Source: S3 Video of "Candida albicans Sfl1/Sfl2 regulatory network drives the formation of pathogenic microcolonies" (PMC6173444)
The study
The authors grow the fungus Candida albicans in a chamber with continuous liquid flow, a stand-in for saliva flow in the mouth, and test which genes and transcriptional regulators matter for the growth of surface-attached communities called microcolonies.

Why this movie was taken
It is one of a set of flow movies comparing wild-type cells with strains lacking a single transcriptional regulator. The strain here is Δrob1, a homozygous deletion of ROB1. Single panel, time-lapse darkfield microscopy with no fluorescent marker: cells scatter light and look bright on black. Medium is YPD at 37°C; flow runs from right to left (shear 0.8 dynes/cm²). For the first 2 h (attachment phase) the medium carries cells (1 × 10⁶ per ml) and images are taken every 2 min; afterwards (growth phase) the medium is cell-free and images are taken every 15 min. The red clock gives hours, from 0.63 to 26.50 h in the supplied frames. The caption gives a 100 µm scale bar.

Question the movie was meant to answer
How do cells lacking Rob1 behave on the surface under flow, in attachment, cell shape and any microcolony growth?

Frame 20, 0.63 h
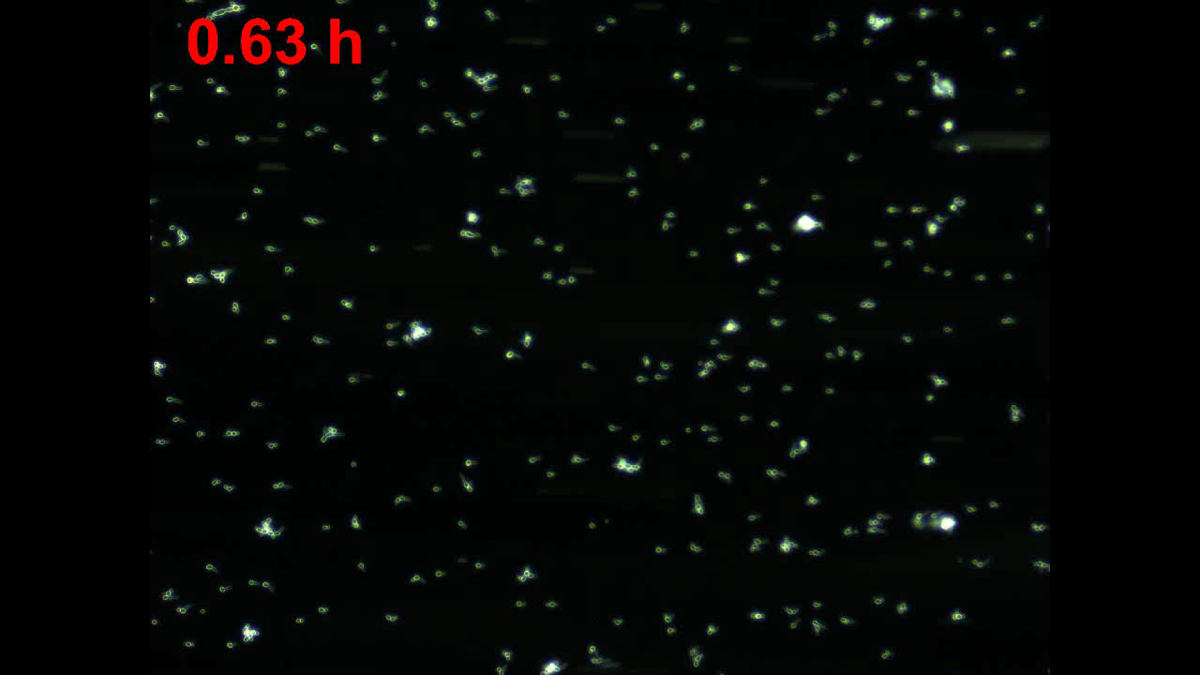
Candida albicans is a fungus that switches between budding yeast and filamentous hyphae. At 37°C, wild-type cells in rich medium usually put out germ tubes within an hour or two. In other work, wall adhesins such as Als and Hwp1 family proteins hold cells to surfaces and to each other, and hyphae give a biofilm its framework. Rob1 is a transcription factor in the network that controls these programmes. Its loss could weaken attachment, filamentation, cohesion or several of these, and steady shear tests them all because weakly held cells and daughters are carried off.

At 0.63 h the surface is still being seeded. Mutant cells have settled as many separate, sharply focused small rings, their walls scattering the light, so early attachment does not strictly require Rob1. Most are single round-to-oval yeasts or pairs, probably mother and bud, and a few small clumps may have arrived already aggregated. Horizontal streaks are probably cells carried past during the exposure, as expected while the inflow contains cells. Many attached cells have a faint short extension, mostly on the upstream side; these could be out-of-focus buds, early germ tubes or blur from loosely held cells. No long hyphae or microcolonies are evident yet.

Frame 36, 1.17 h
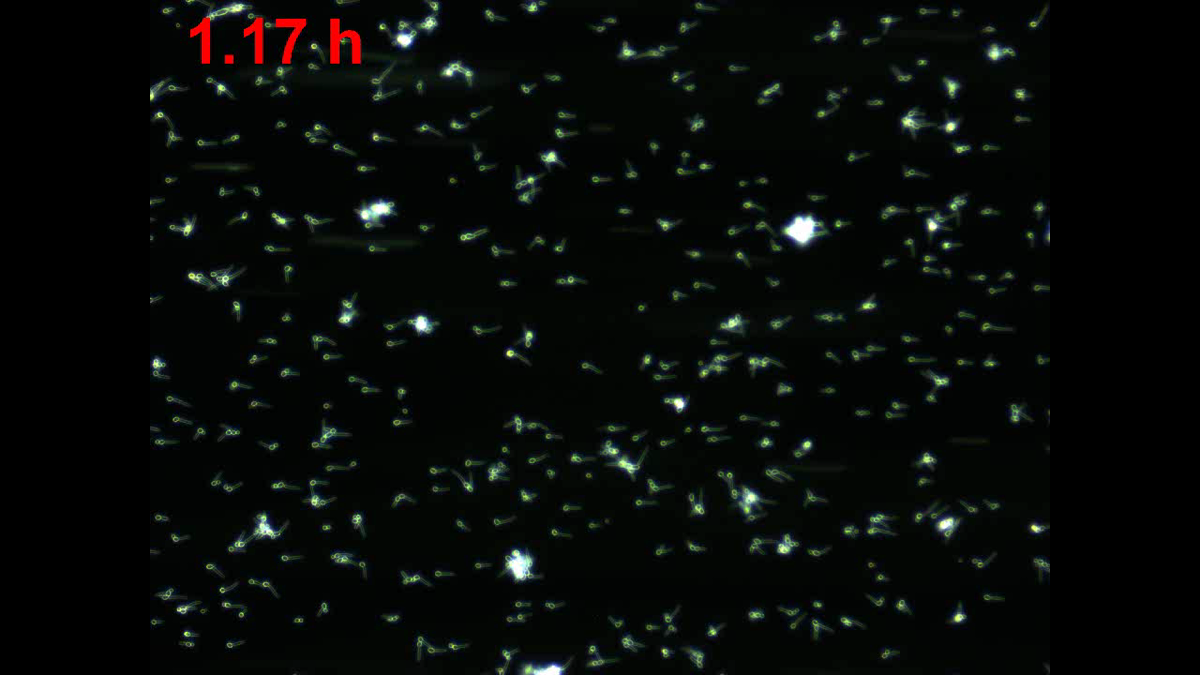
Cells lacking Rob1 have started to filament. The faint extensions left open at 0.63 h now read as germ tubes: on the same anchored cells they lengthen steadily, many reaching two or more cell diameters by 1.17 h. Rob1 is therefore not needed to start polarised growth here. Warmth and rich medium probably act through cAMP-PKA and other hyphal regulators, directing secretion and wall synthesis to one tip.

About 85% of clear single tubes point upstream. Most mother cells stay within a cell radius of where they landed while the tube extends, so drag swinging the mother behind an adhered tube is unlikely; the tube is built toward the flow. The wild-type movie of this set shows a similar bias, so it does not depend on Rob1. Its cause is not shown.

Attachment continues: new single cells fill gaps, and most earlier ones hold position. Clumps are less stable. A large one lodges in the lower field around 0.80 h, too suddenly for growth, while others shrink or vanish by about 1.0 h, so some aggregates hold on weakly. Whether this exceeds wild-type loss cannot be judged here.

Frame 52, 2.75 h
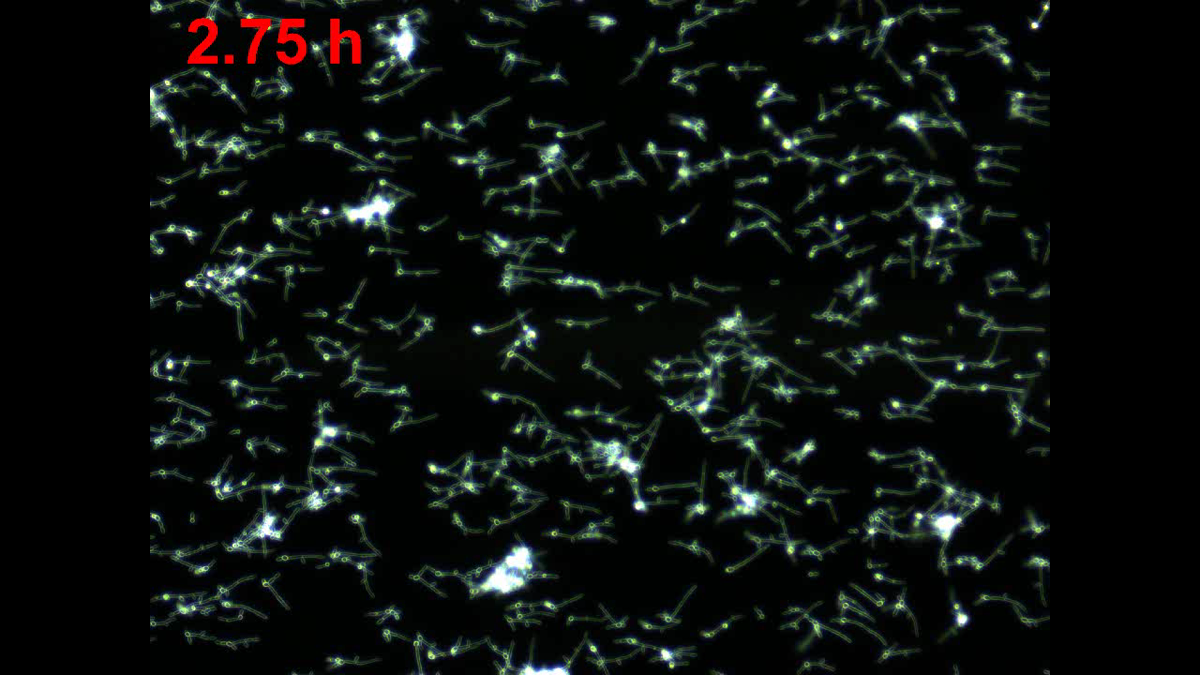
Rob1-deficient cells keep extending their filaments, so polarised growth is sustained as well as started. Tubes of two or more cell diameters at 1.17 h often span six or more by 2.75 h, and neighbouring filaments now overlap in loose meshes. Small round outgrowths also appear on mother cells and along some filaments. These are probably new buds or branches from resumed cell cycles, though the frames cannot separate true hyphae from pseudohyphae.

Seeding added cells until about 2 h. Some joined cells already attached: a chain of bright cells bridged two groups by 1.83 h, and an aggregate lodged on a small cluster by 1.93 h. With the inflow now cell-free, further gain must come mainly from growth or from cells resettling.

Cohesion remains uneven. The largest upper clump persists, slightly enlarged, to 2.50 h but is gone by 2.75 h, and the late-arriving aggregate has shrunk to a few filamentous cells by 2.25 h. Drag probably exceeded their few surface bonds, while many single filamentous cells and the large lower clump hold.

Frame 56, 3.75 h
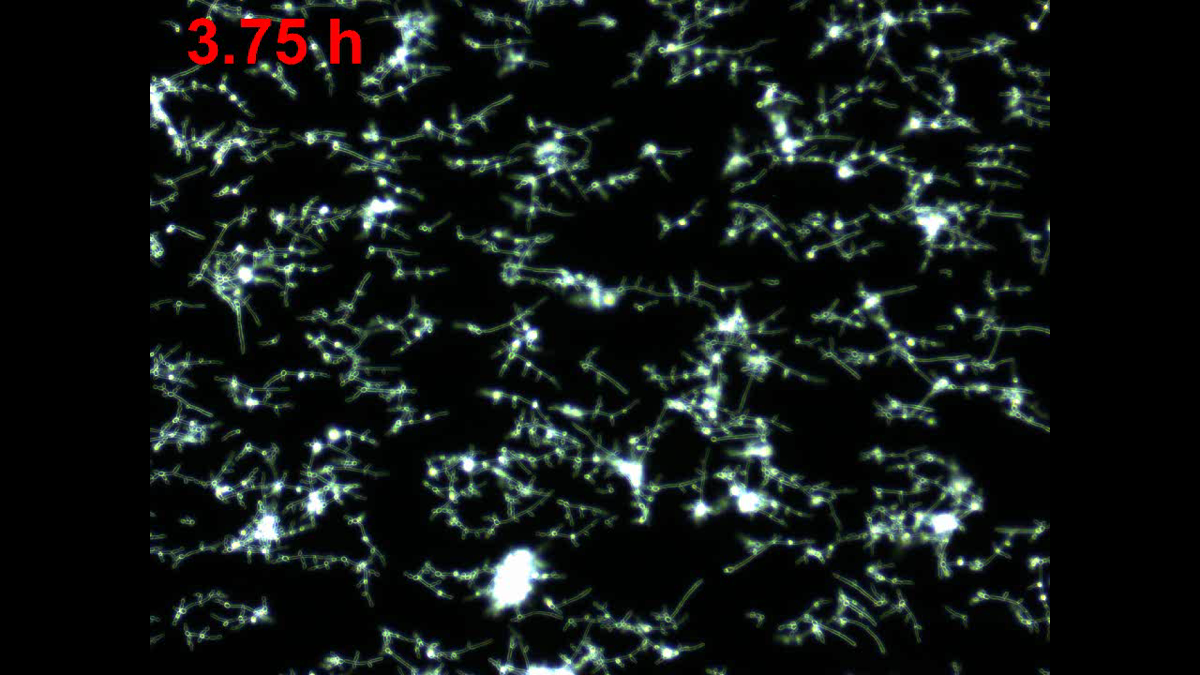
The Rob1-deficient cells now put much of their growth into side outgrowths as well as longer filaments. Isolated filaments carry more and larger round or short projections, often spaced along their length. Probably nuclei have divided and septa have formed, letting subapical compartments re-enter the cell cycle and bud or branch. In other work, lateral yeast emerge near hyphal septa, but these frames cannot separate them from young branches or pseudohyphal cells.

Tip growth has become uneven. Some isolated primary filaments nearly stop lengthening from about 3.25 h, while others keep extending. In another mutant, eed1, germ tubes start normally but turn into budding filaments after about 3 h and lose their hold on plastic (PMC3075580), so such a switch could matter here, though only some filaments show it.

Side growth thickens the local meshes, and bright, blurred spots probably mark cells rising above the surface.

Cohesion still fails in places. The upper-left clump loses much of its mass between 3.25 and 3.50 h, and the one below it shrinks by 3.75 h. The large lower clump holds and becomes more compact, while most surface filaments keep their positions.

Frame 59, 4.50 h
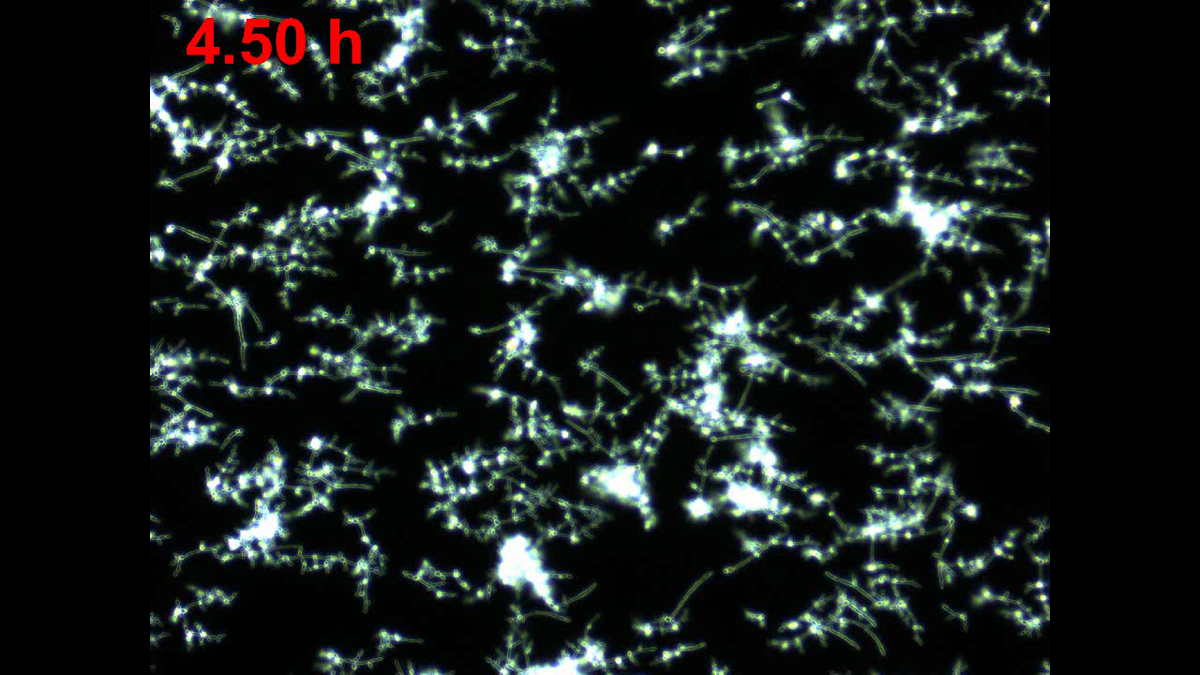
The Rob1-deficient cells are still dividing, mostly by lateral budding or branching. Some isolated primary filaments have stopped lengthening while others still extend, but nearly all carry more and larger side cells, crowding the meshes around the older groups. Biomass can therefore rise where anchored filaments hold, and several clusters thicken noticeably, including the central-lower one and the upper one near the upstream edge.

Cohesion remains the weak point. The left-hand mesh loses its bright centre by 4.00 h, leaving long filaments on the surface, and an upstream lower cluster sheds most of its core by 4.25 h. The bound filaments often remain, so failure probably occurs between cells or where raised cells meet more drag. Weaker adhesin expression is one possible cause, untested here.

The large lower clump, which I had called stable, shrinks by 4.00 h and then gains an upstream projection by 4.25 h. That is fast for growth alone; it may have caught detached cells or been rearranged by flow.

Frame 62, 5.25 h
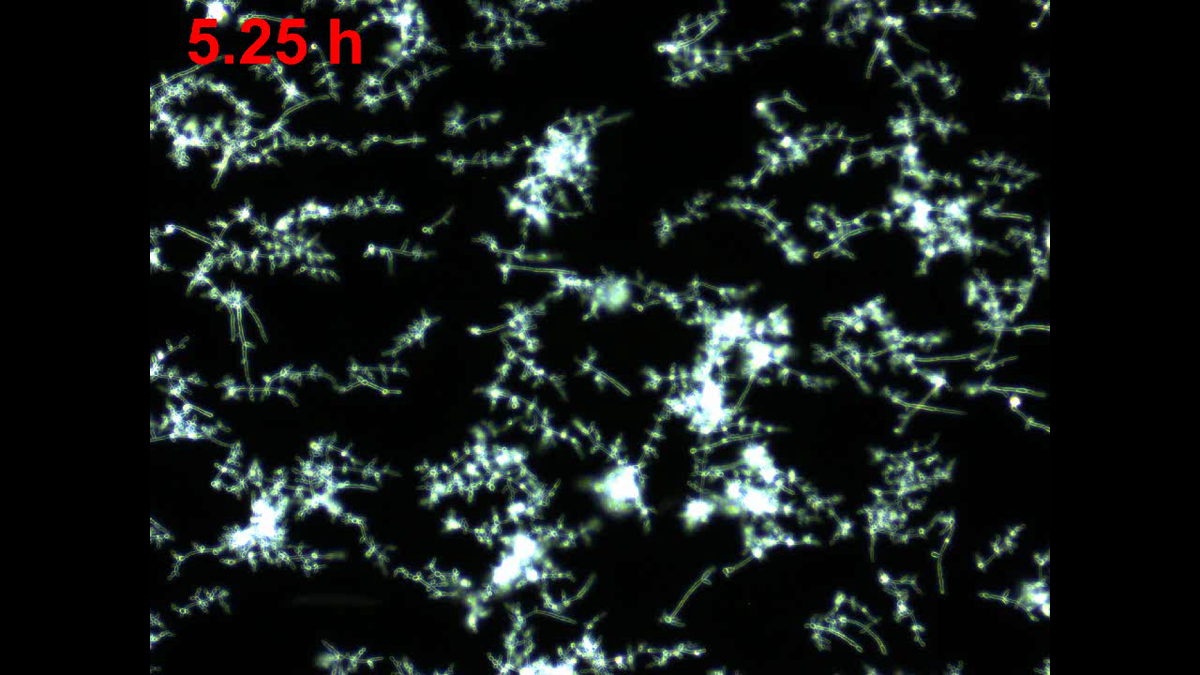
Cells lacking Rob1 are still growing, but loss now outweighs gain over much of the surface. An upper-left cluster disappears by 4.75 h, and the mesh below it starts thinning. A broader loss follows between 5.00 and 5.25 h: many bright raised cells vanish, exposing barer, sharper filaments, and the large lower clump sheds much of its mass. A small isolated filament group also disappears entirely. This qualifies my earlier emphasis on failure between cells, since attachment to the surface must sometimes fail too.

Lateral growth probably adds drag faster than these cells strengthen their bonds, and some lost cells may be released lateral yeast. Because the late loss is so widespread and sudden, a brief flow disturbance is also possible.

Some groups resist. The upper-middle cluster becomes larger and denser, probably by growth plus captured cells or neighbouring filaments folding in, and the central cluster thickens. Microcolony-like accumulation is therefore possible without Rob1, though its persistence is uncertain.

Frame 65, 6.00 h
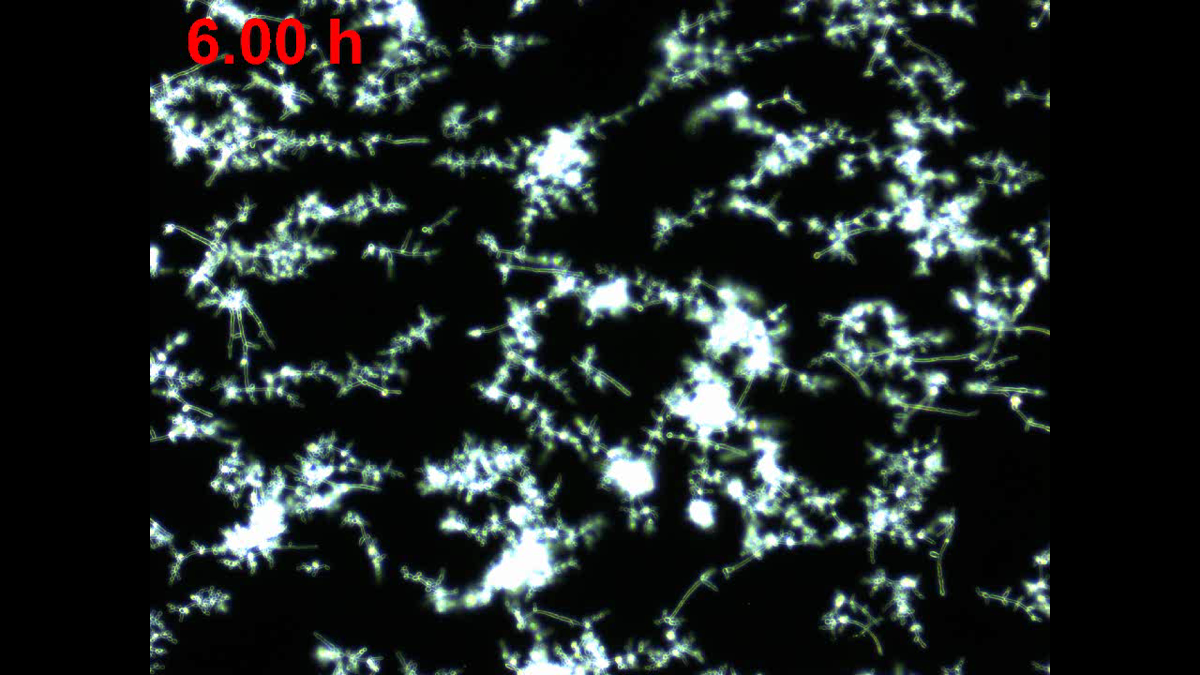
Growth and local accumulation again outpace loss in the Rob1-deficient population, so the 5.25 h shedding was an episode rather than the start of steady decline. Surface filaments carry more lateral cells, and several anchored clusters, especially the two central ones and the lower one, become denser and rounder. Continued budding or branching probably combines with flow pulling loose chains together.

Mechanical weakness persists. The group just below the central clusters thickens until 5.75 h, then loses its dense core by 6.00 h, leaving filaments and a compact remnant. A clump lodged on a filament downstream of the centre at 5.50 h is gone by 5.75 h, so capture can be brief. One filament below the central clusters changes angle from frame to frame, both ends shifting while it stays close to the cluster, suggesting that some hold at few points and pivot.

By 6.00 h a chain links an upper group to the dense cluster downstream, and a blurred tail trails downstream of another. Both appear too fast for growth alone and are probably cells peeled loose but still tethered, or newly snagged.

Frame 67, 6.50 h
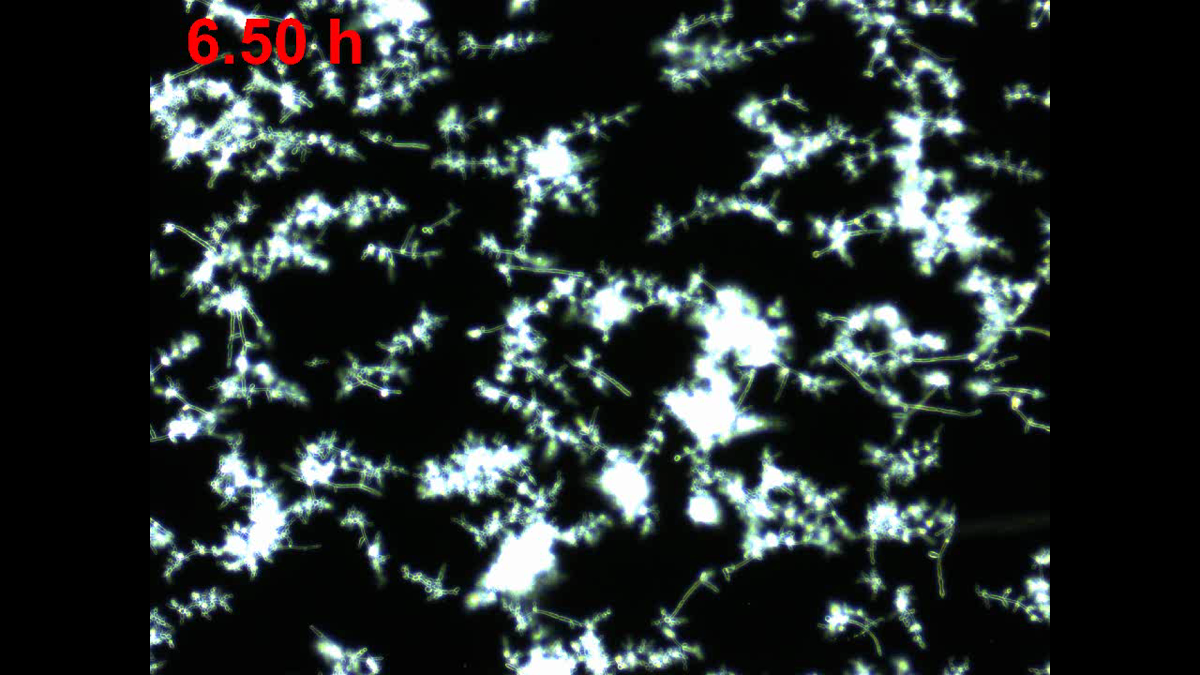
The Rob1-deficient population keeps growing, but its biomass is becoming concentrated in fewer anchored clusters while weakly held parts wash away. The linking chain and blurred tail seen at 6.00 h are both gone by 6.25 h, and the upper group at the chain's upstream end has lost its bright core. This supports the idea that both were loosely tethered material under drag.

The two central clusters expand and nearly merge by 6.50 h. The lower one gains a blunt upstream projection just as the dense column in the neighbouring upstream mesh disappears, so it may have caught or folded in some of that material. The large lower cluster loses its downstream tail by 6.25 h, then enlarges again.

Elsewhere, gaps open in a left-hand chain and in a right-hand mesh between 6.25 and 6.50 h, while their remaining filaments stay put. Cell-to-cell links therefore still seem to fail often. A faint streak at the upstream edge at 6.50 h is probably detached material passing, since the inflow is cell-free.

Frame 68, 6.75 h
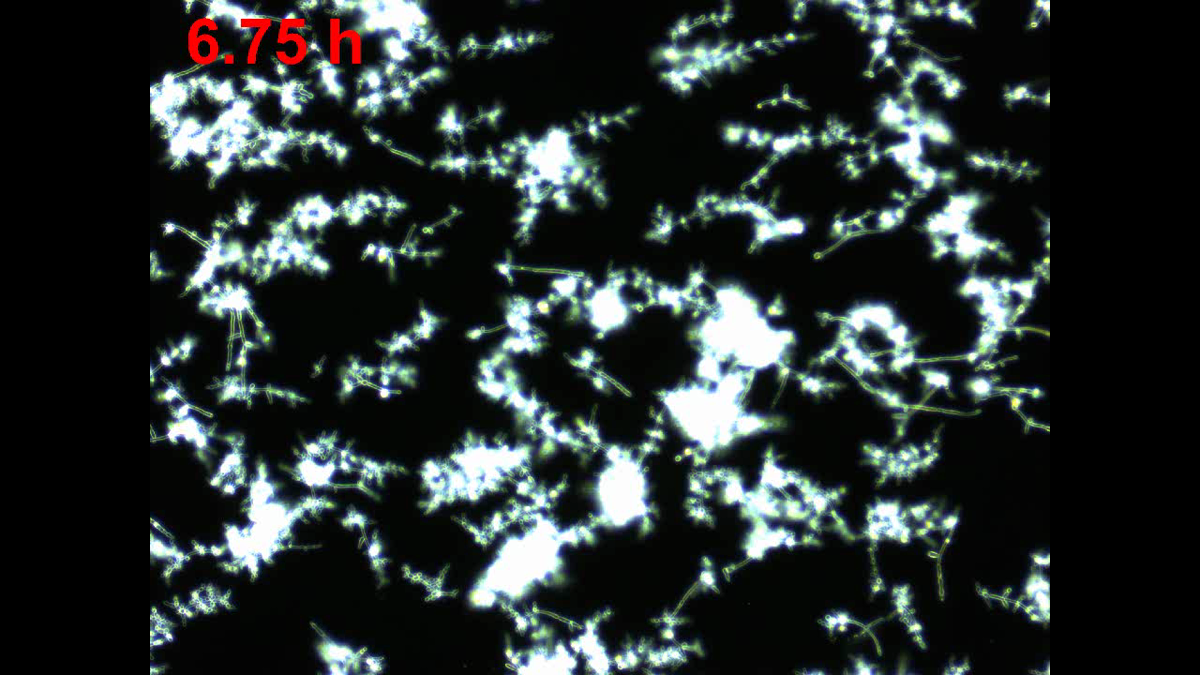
The Rob1-deficient population is again shedding weakly joined material while its densest clusters keep it or add to it. In the upper right, the thick column linking two groups comes apart, leaving its upstream lower part as a separate cluster. Just downstream, a hooked group loses the cells that joined it to a small branched filament, which stays in place, while its remaining chain now lies more nearly along the flow. A neighbouring group is also stripped to a clear filament framework. Failure between cells, with anchors surviving, explains these losses best.

Some released material probably lodges again: a chain downstream of the stripped group gains a bright knob too quickly for budding alone. Similarly, the compact remnant below the central clusters disappears as the cluster downstream of it enlarges, though transfer was not seen directly. The upper central cluster and the ring-shaped mesh upstream of it also thicken, probably by lateral growth plus inward folding of loose chains. Local accumulation thus continues without Rob1, but many connections remain fragile.

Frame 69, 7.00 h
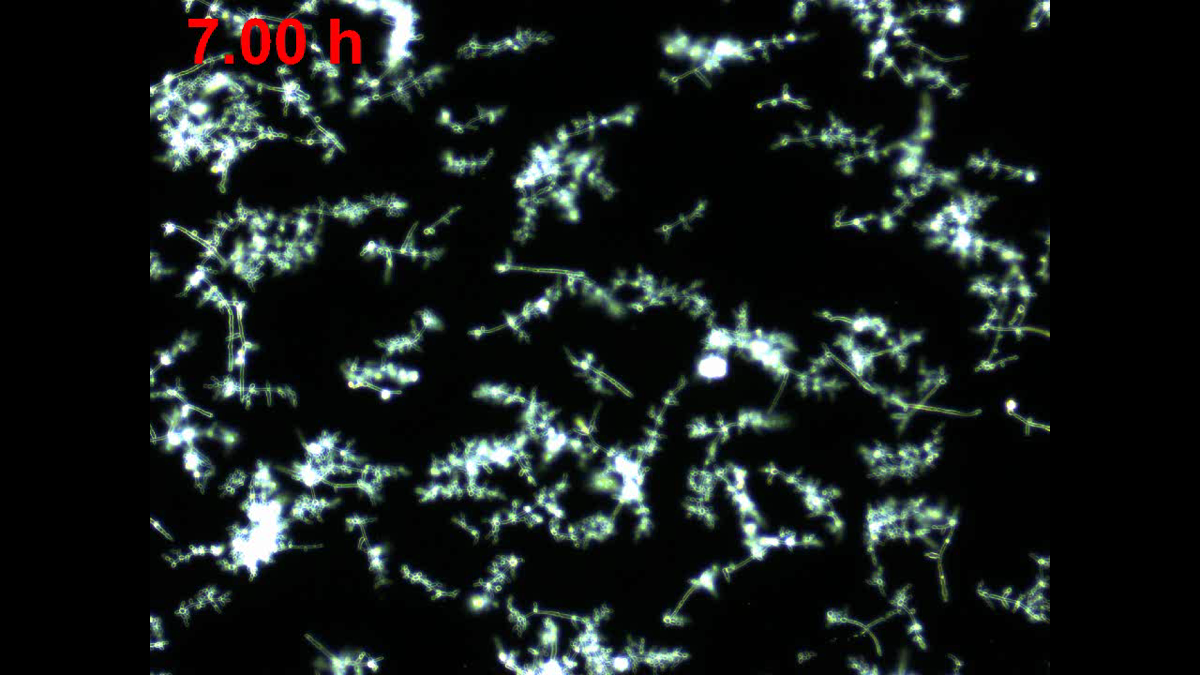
Cells lacking Rob1 have just undergone their most extensive shedding so far, losing most of the raised biomass built up since 5.25 h. The two nearly merged central clusters are reduced to a filament framework and one compact clump, and the dense lower cluster leaves only a short chain. The lower-left cluster is the main exception, keeping much of its core.

Many underlying filaments, with their lateral cells, stay exactly where they were. The failure was therefore mostly between cells, above the anchored layer. Some anchors failed too, because the hooked upper-right group is largely gone. Growing piles probably caught more drag than their few bonds could bear, perhaps because adhesins or matrix are deficient. Such synchronous loss could also reflect a brief flow surge or bubble, which these frames cannot exclude.

This corrects my 6.50–6.75 h reading: those clusters were accumulating cells but were not durably consolidated. The surviving filaments can still seed regrowth.

